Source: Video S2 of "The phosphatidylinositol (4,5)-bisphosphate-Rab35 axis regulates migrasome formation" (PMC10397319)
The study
Migrasomes are vesicular organelles that form on the ends or branch points of retraction fibers, the thin membrane strands left at the trailing edge of migrating cells. The authors use live imaging, knockouts, inhibitors and binding assays, mainly in cultured NRK (rat kidney) cells, to ask whether phosphoinositide lipid signalling plays a part in making migrasomes.

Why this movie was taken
It follows PIP5K1A, a kinase that converts the lipid PI4P into PI(4,5)P2, in a living NRK cell with no drug or knockout described. The cell expresses PIP5K1A-GFP (green) and TSPAN4-mCherry (red), a tetraspanin used as a migrasome marker; overlap looks yellow. Single panel, structured illumination microscopy (SIM), 12 frames at one frame per 8 min; the printed clock (hours:minutes) runs from 00:00 to 01:28. Scale bar 10 µm.

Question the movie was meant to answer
Where is PIP5K1A found along retraction fibers and at sites where migrasomes may form, and how does its signal change over time compared with that of TSPAN4?

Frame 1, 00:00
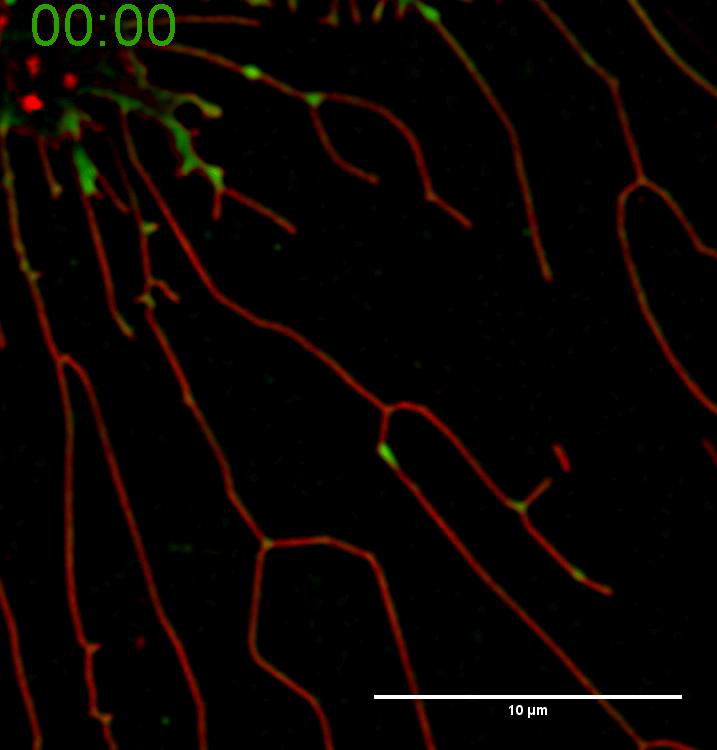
The rear of a migrating NRK cell is pulling away from the substrate, leaving membrane drawn out into retraction fibers: thin tubes, still anchored at points along their length, that run from the ragged trailing edge and fork where strands meet. In other work, migrasomes swell at fiber tips and branch points as tetraspanins and cholesterol gather into stiff membrane domains. PIP5K1A makes PI(4,5)P2 from PI4P, so local recruitment of the kinase could mark a site with this lipid before TSPAN4 assembles there. The movie tests that order, though it shows the enzyme's location, not its lipid product.

At this point the network is laid down, but no large, round migrasome is evident. TSPAN4 coats the fibers fairly evenly, and its bright spots inside the cell body are probably endosomes or lysosomes. PIP5K1A is already uneven: it is strong in the broader membrane remnants at the cell edge and concentrated in small foci at several forks and along some shafts, while other stretches carry little. TSPAN4 is not matchingly enriched at the strongest foci, so extra membrane alone explains them poorly. They may be future migrasome sites, or simply wider pockets holding more cytosolic kinase; later frames should help separate these.

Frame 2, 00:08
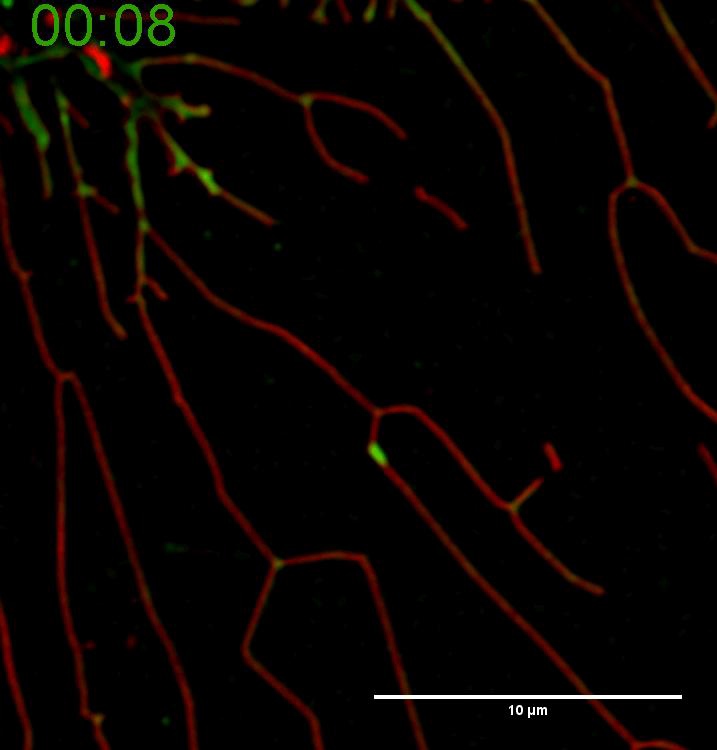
The retraction-fiber network is still being remodelled by tension as the rear of the cell withdraws. Near the cell, two separate fibers have come together at what was a small PIP5K1A-positive spur, making a new fork with a shared, kinase-rich stem. Farther out, two forks have shifted away from the cell by more than the general drift, probably because their strands pull together and merge like a zipper. Another fiber has lost its middle stretch, leaving a detached, TSPAN4-positive piece, so it has probably snapped.

Most PIP5K1A foci proved short-lived: those along the upper fiber and near the distal tip have faded, and several forks have dimmed. The focus just beyond the central fork, however, stays put, keeps its elongated shape and carries slightly more kinase (roughly a fifth). TSPAN4 has not visibly concentrated there, making it the best candidate for a site where kinase enrichment precedes TSPAN4 enrichment. The fading foci may have been brief recruitment or cytosol draining from wider pockets. No round migrasome is evident yet.

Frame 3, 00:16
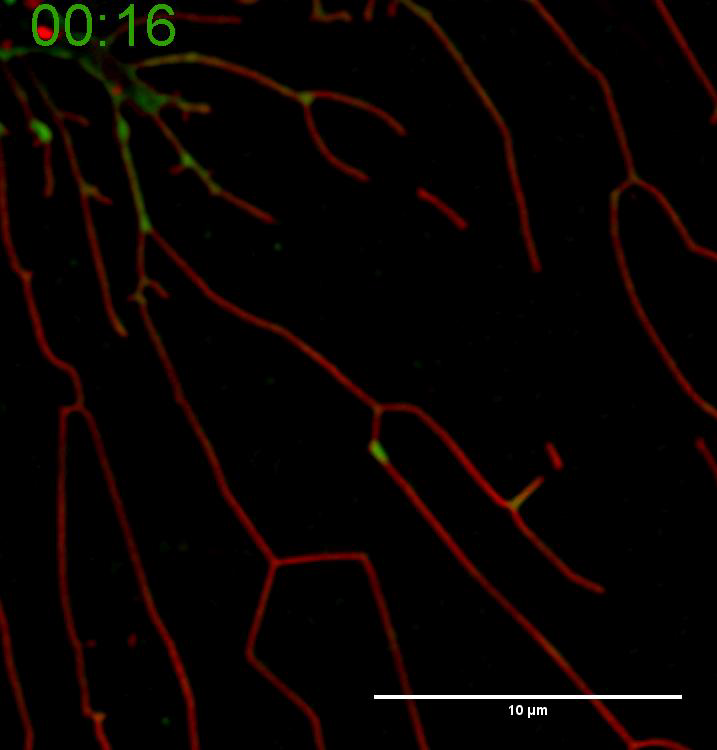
The trailing edge is thinning from broad, cytoplasm-filled remnants into true retraction fibers, and PIP5K1A is left in compact pockets as it does so. The long kinase-rich remnant beside the cell has shrunk to one bright bead on a thin TSPAN4-positive strand. The neighbouring shared stem has narrowed too, keeping kinase in a small swelling and at its fork. Tension probably squeezes the tube so that cytosol drains back or collects in beads and junctions. That favours trapped volume for these proximal foci, though kinase binding to membrane there could add to it.

Farther out, the left-hand fork has slid about 1 µm from the cell along one of its strands, lengthening the stem, which supports zippering. Several distal forks have lost more kinase while their TSPAN4 remains, so a junction alone does not hold the enzyme. The focus beyond the central fork persists but has lost about a third of its kinase signal, so even this site is not yet a stable sink; it still lacks clear TSPAN4 enrichment or rounding into a migrasome.

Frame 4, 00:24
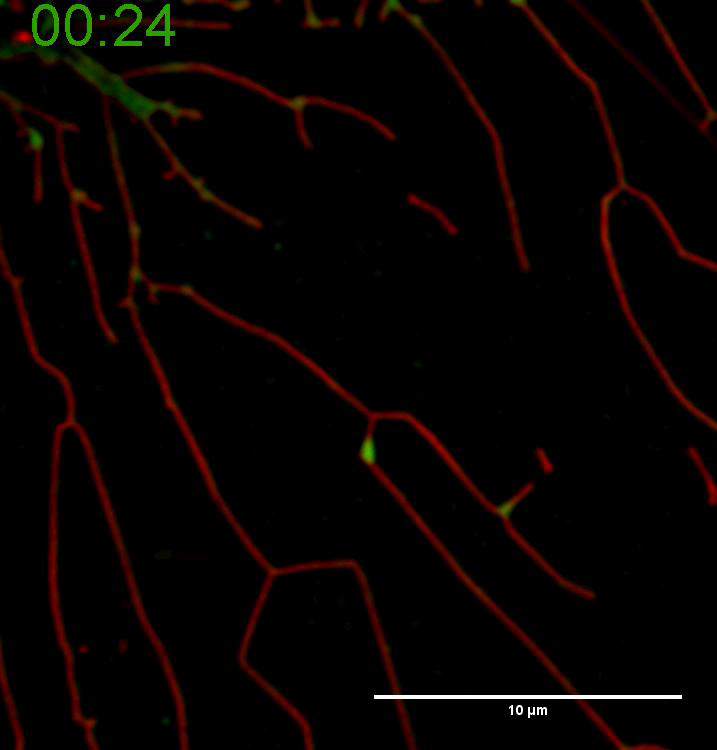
PIP5K1A is draining from most of the proximal fibers while it recovers at one distal site and becomes compacted at another. The focus beyond the central fork has regained much of what it lost, and is now broader, teardrop-shaped, and turned into line with the short strand above it. At the side-branch fork nearby, kinase that had spread along the branch is now gathered at the junction, with no more in total than before, so there it has redistributed rather than accumulated. The thin fibers leading to both carry little kinase, so fresh inflow from the cell body is less likely than local capture on membrane or pooling of cytosol from adjacent tube. TSPAN4 shows no matching enrichment at either site, and neither has rounded into a migrasome.

Near the cell, the shared stem has lost its swelling and much of its kinase, supporting trapped volume there. Its fork has slid more than 1 µm outward to meet a former side spur, as zippering would predict. One arm of the upper fork has shortened to a stub, probably because its distal anchor let go.

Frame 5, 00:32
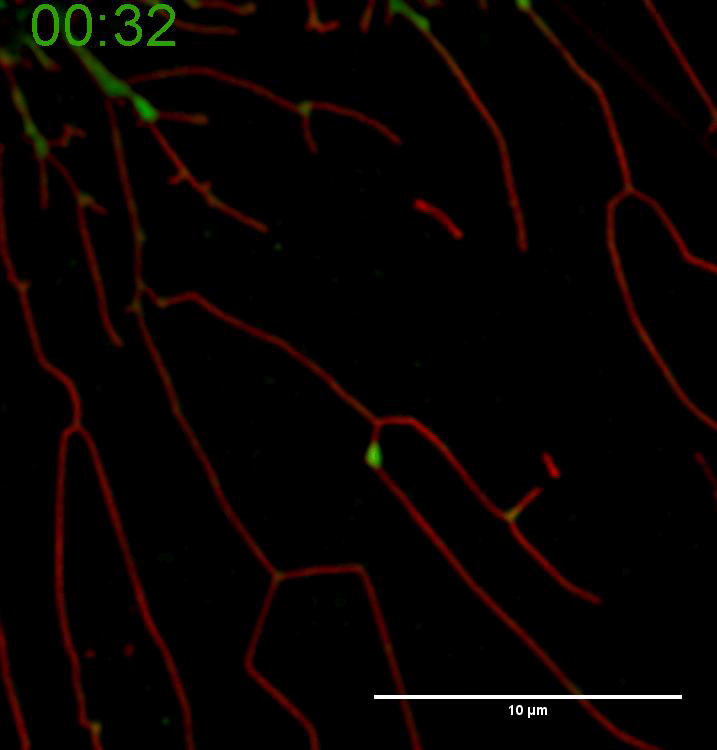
Tension keeps merging and squeezing the trailing membrane into thin tubes, and PIP5K1A is pooling in what is left. Beside the cell, the strand carrying the kinase bead and its neighbour have joined, probably by zippering, into one kinase-rich stem, leaving the neighbour's old corner as a crooked side stub. The broad remnant next to it has pinched into two swellings, the outer one brighter. Because these still appear connected to the cell body, squeezed cytosol explains them well enough. One long fiber has also shortened at its tip by nearly 1 µm.

Farther out, the focus beyond the central fork stays bright and compact despite thin, kinase-poor fibers on both sides; that persistence fits membrane retention, though a trapped pocket remains possible. The side-branch fork has dimmed, so its gathering did not build further. Kinase has returned at a TSPAN4-positive kink on a distal fiber at lower left, where a focus seen at the start had faded, so this is another site that loses and regains it. TSPAN4 still shows no enrichment at the central focus, and no migrasome has rounded up there.

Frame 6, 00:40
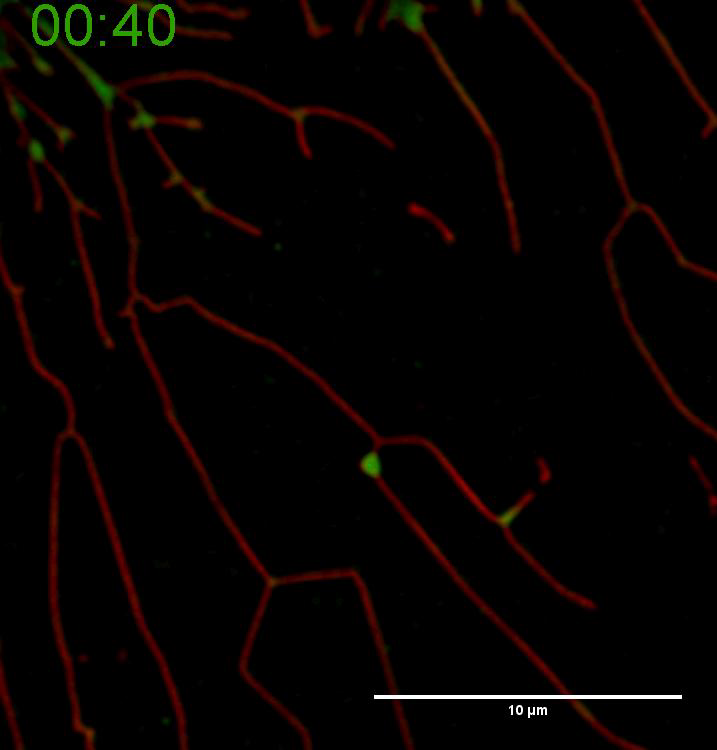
The strongest PIP5K1A site is swelling into a rounder body while kinase drains from the remnants near the cell. The central focus has changed from a narrow teardrop to a plumper bulge about 0.7 µm across, and its fork has slid roughly 0.5 µm toward it, probably by zippering, so the linking strand is now very short. Fluid or membrane pushed ahead of the fork could help inflate it, but the total kinase signal holds as the body swells, consistent with retention at membrane. TSPAN4 now lines the bulging flank about as brightly as it coats nearby fibers: the tetraspanin is on this membrane but not concentrated there, so this could be an early migrasome whose tetraspanin has yet to build.

The side-branch fork has regained kinase, now extending along its branch, so its earlier dimming was not a final loss. Near the cell, the remnant's outer swelling has collapsed to a small kinase-positive junction on a thin strand, as expected for drained cytosol. The side stub there again has its own strand back toward the cell, so the merger I described at 00:32 was incomplete or reversible.

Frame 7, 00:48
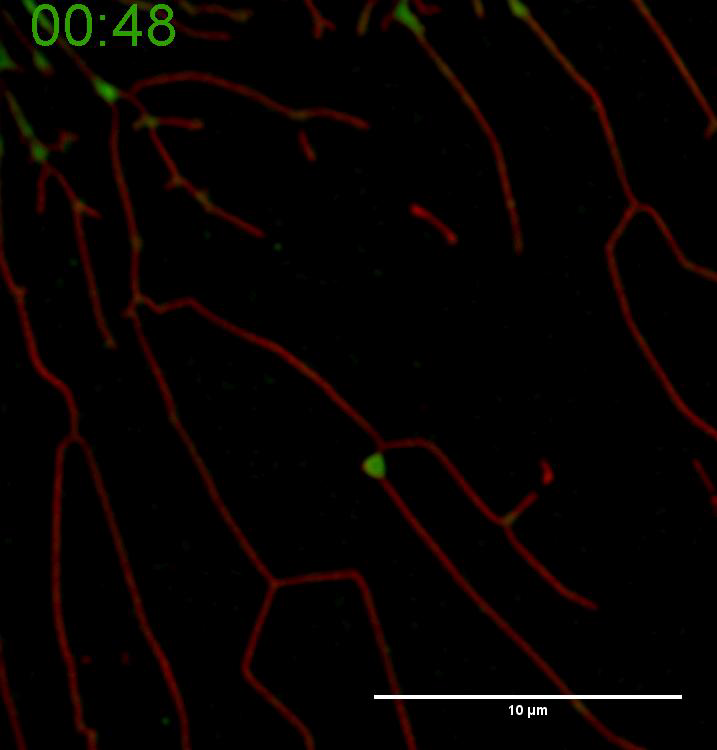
The central PIP5K1A site is holding its kinase while the side-branch fork loses its own. The bulge beside the central fork is slightly broader, about 0.75 µm, and still strongly PIP5K1A-positive, though the strands joining it remain thin and kinase-poor. TSPAN4 still lines one flank at about the brightness of the adjoining fibers, much as at 00:40, so tetraspanin enrichment has not clearly begun. The side-branch fork has lost most of the kinase it had regained, which suggests brief, reversible pooling rather than stable capture.

Tension is still remodelling the network. On the upper fiber, the side branch has broken from its fork, leaving a detached TSPAN4-positive piece, and the fiber's free end has shortened by about 1 µm. Near the cell, the side stub has lost its separate strand and now joins the kinase bead sideways, so the neighbouring strands have probably zippered together again. The larger remnant has narrowed toward the cell into a compact, kinase-rich bead, as expected if squeezed cytosol is trapped there.

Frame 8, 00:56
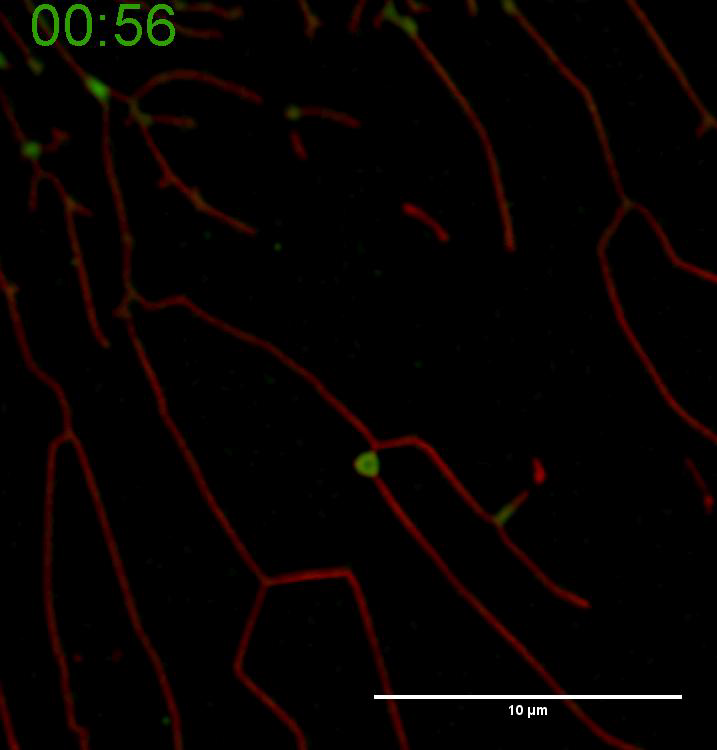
The body that PIP5K1A marked first is rounding up, and TSPAN4 now outlines more of its surface, so the central site looks like a young migrasome. It has gone from a lopsided bulge to about 0.8 µm across. The TSPAN4 total on it has risen, but the rim is no brighter than nearby fibers, which also look brighter in this frame, so most of the gain may be extra membrane rather than enrichment. TSPAN4 was on this membrane all along; what came first is the local concentration of kinase. In other NRK cells, swellings with little TSPAN4 likewise form before it is recruited to stabilize them [PMC9950420]. That order fits a preparatory role for PI(4,5)P2 without proving cause. The kinase is dimmer per area, but its total has not fallen, so it is spreading over a larger body rather than leaving.

The upper fiber has snapped between its arch and its outer stretch, and a small PIP5K1A-positive bead now caps the cut end of the detached piece. That kinase cannot have come from the cell after the break; recoiling membrane probably pooled what was already there. The side-branch fork has refilled along its branch, again reversibly. Near the cell, the leftmost bead has rounded as its cell-side strand thinned and lost kinase, and the upper fork has slid outward, probably by zippering.

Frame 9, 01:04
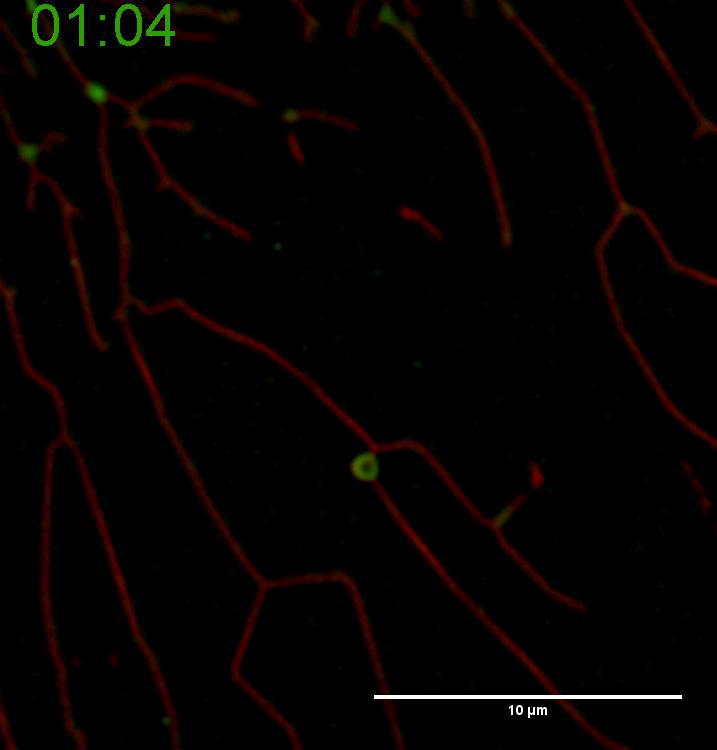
The young migrasome is becoming a hollow vesicle with PIP5K1A on its membrane. The central body has grown slightly, to about 0.9 µm, and its kinase now forms a ring around a dimmer center. Trapped cytosol would fill the lumen, so the ring favours membrane-bound kinase, probably held there by lipid or protein partners, and weakens the trapped-pocket explanation I kept open earlier; the center still carries signal, so some kinase may be inside or simply not resolved from the membrane. TSPAN4 shares the rim, most clearly on the side facing away from the fibers, where for the first time it slightly exceeds the adjoining fibers. That relative gain comes because the fibers have faded while the rim has not. The kinase total has barely changed, as expected if a similar amount is spread over more membrane.

Elsewhere, kinase foci are fading without forming migrasomes: the side-branch fork and the cap on the detached piece have both dimmed. At another stretch of the cell edge, a two-lobed remnant's outer swelling has lost kinase, as expected for drained cytosol. A kinase-poor detached fragment has thickened at one end, probably as its membrane recoils.

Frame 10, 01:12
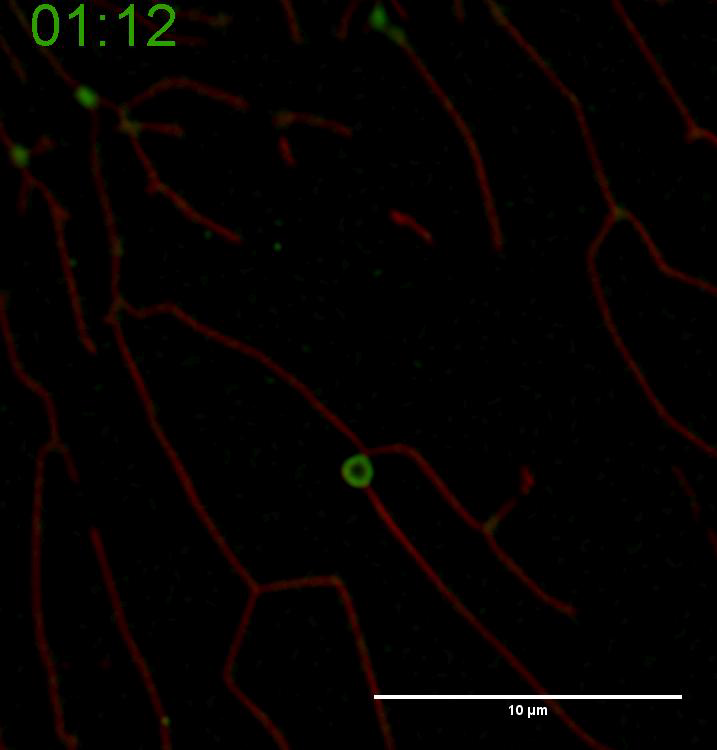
The young migrasome is still growing, and PIP5K1A stays on its expanding membrane. The vesicle is now about 1 µm across, with a more even kinase ring around a clearer lumen. The ring's kinase signal is up by nearly half, but fixed specks on the substrate and a remnant at the cell edge brighten by a similar amount in this frame, so a focus or exposure change can account for it; retention is shown, new binding is not. TSPAN4 has not kept building: it shows mainly as a faint trace on the side facing away from the fibers, weaker relative to both kinase and fibers than at 01:04. Its enrichment therefore remains modest.

Below the left-hand fork, one arm has snapped under tension, leaving a short stub and a gap of about 1.7 µm. Neither cut end gathers kinase, so breakage alone does not concentrate it. The detached piece's cap and the side-branch fork keep fading, while the beads near the cell persist without becoming rings.

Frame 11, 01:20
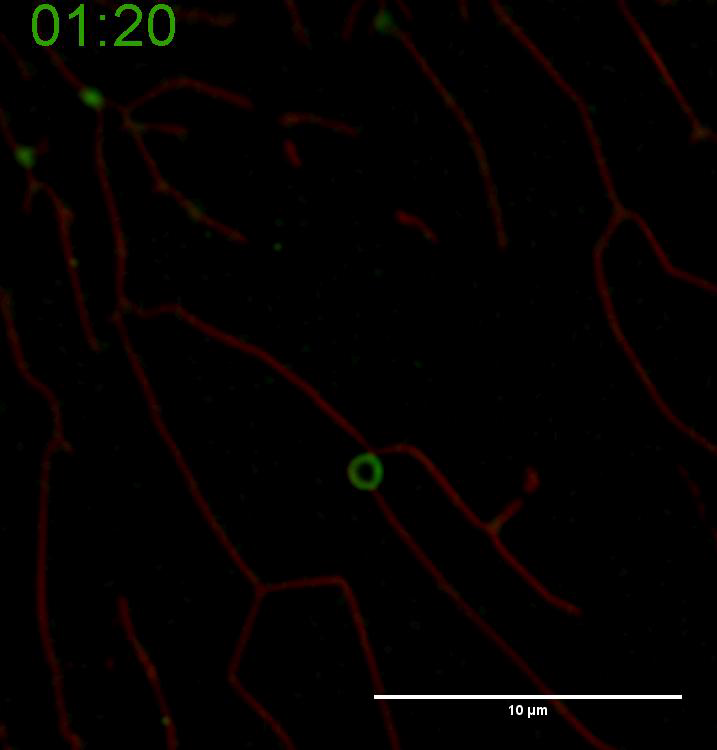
The young migrasome is still inflating, with PIP5K1A held on its membrane. The vesicle has grown to about 1.1 µm and its lumen is now dark, so the kinase sits at the rim rather than in trapped fluid. That growth adds roughly a fifth more membrane, while the total kinase signal barely changes and the ring dims somewhat. A retained pool spreading over a larger surface is enough to explain this. TSPAN4 remains only a faint contribution on the side away from the fibers, so its enrichment has not advanced.

The arm that snapped below the left-hand fork has recoiled at both ends: its outer piece shortened by more than 2 µm and its stub nearly vanished. TSPAN4 has brightened in a thickened stretch of the outer piece, probably as slack membrane bunches up, but little kinase gathers there. At the cell edge, the two-lobed remnant has lost its outer swelling and much of its kinase, as draining cytosol would predict, while the two beads beside it on the left change little. A faint kinase focus has returned at a small junction on a nearby fiber that carried kinase earlier and had faded.

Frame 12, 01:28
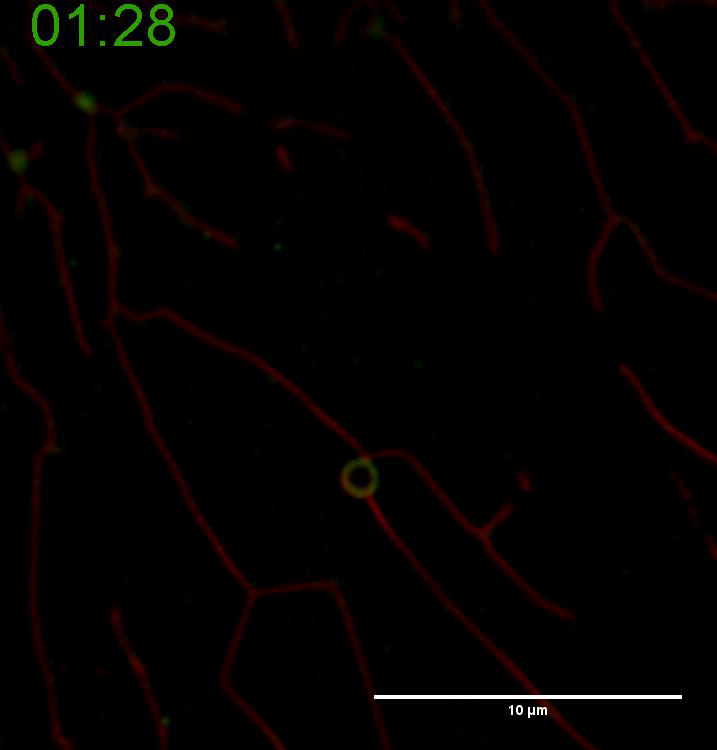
TSPAN4 has risen on the young migrasome's membrane while the PIP5K1A signal falls, giving a more mixed rim. The vesicle has grown to about 1.2 µm, and its kinase ring has dimmed by about 40%, more than this small expansion should cause. Kinase-rich beads near the cell dim by about a third over the same interval, however, so focus, bleaching or a general decline can explain most of it; selective loss from the vesicle is not shown. TSPAN4 now follows most of the rim, strongest away from the incoming fibers, and matches or exceeds the fibers, which have not brightened overall. The stall at 01:12 and 01:20 was therefore temporary, though this rise rests on one frame. TSPAN4 has also recovered on the fiber just beyond the vesicle, which has brightened and dimmed before, so it is weak evidence for a supply route. Across the movie, PIP5K1A is enriched here first and TSPAN4 later, fitting an early role for the kinase without proving cause.

Elsewhere, one arm of the far-right fork has snapped, opening a gap of about 2 µm, and neither end gathers kinase. The side-branch fork and the focus that returned at 01:20 have faded, so most kinase foci never mature.

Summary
As this NRK cell pulls away, its trailing edge is drawn into TSPAN4-coated retraction fibers, which tension thins, apparently zippers together at sliding forks, and sometimes snaps. PIP5K1A starts unevenly distributed (00:00), in broad remnants near the cell and in foci along fibers and at forks. Most proximal kinase fades or collects in beads as the remnants thin, probably because cytosol drains or is trapped. Several distal foci also fade, and the side-branch fork loses and regains kinase repeatedly.

One focus, just beyond the central fork, behaves differently. It dips at 00:16, recovers by 00:24, and swells to about 0.75 µm by 00:48 without losing kinase. TSPAN4 lines one flank at fiber level from 00:40, outlines more of the body at 00:56, and slightly exceeds the fibers on one side at 01:04. A kinase ring appears at 01:04 and surrounds a dark lumen by 01:20, which argues for membrane binding. The vesicle reaches about 1.2 µm at 01:28, when TSPAN4 follows most of the rim. It resembles a migrasome, and PIP5K1A probably helps prepare the membrane by making PI(4,5)P2, though this movie does not show the lipid.

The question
The movie answers partly. PIP5K1A occupies discrete foci at forks and along fibers, whereas TSPAN4 coats fibers more continuously. At the one site that became migrasome-like, kinase was concentrated from 00:00, while TSPAN4 stayed at or below fiber level until about 00:56; modest enrichment showed at 01:04, lapsed at 01:12 and 01:20, and returned at 01:28. Kinase enrichment therefore precedes TSPAN4 enrichment, matching the two-stage order seen in other NRK cells, where swellings poor in TSPAN4 form first and then recruit it [PMC9950420]. However, kinase was present before recording began, so its arrival was missed. Its total on the body held or rose until 01:20; the brightening at 01:12 also affected fixed specks on the substrate, and the fall at 01:28 was shared by beads near the cell, so neither shows recruitment or release. One vesicle cannot establish a rule, and order does not prove cause.

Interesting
1. Most kinase foci do not mature. The side-branch fork repeatedly gains and loses kinase, yet never swells, and a distal kink and a small proximal junction also lose and regain it. Maturation may require kinase to persist beyond a threshold, or another factor. I am confident of the pattern, less so of its meaning. Following many foci with a PI(4,5)P2 sensor and a cytosolic volume marker would separate recruitment from pooling.

2. The vesicle keeps inflating beside thin fibers. If spherical, growing from 0.75 to 1.2 µm means about 2.5 times the membrane and four times the volume. Fibers may supply membrane, helped by fork zippering, while water enters across the membrane. Growth is clear; the sources are speculative. Photobleaching membrane dye on adjoining fibers, cutting them, or changing osmolarity would test this.

3. TSPAN4 builds unevenly, mainly on the side away from the incoming fibers. It may settle in a domain there, or that side may simply bulge free of the fibers' pull. The outer fiber's brightening at 01:28 is one of several fluctuations, so it says little about supply. Confidence is low; TSPAN4 photoactivation and three-dimensional imaging could test it.

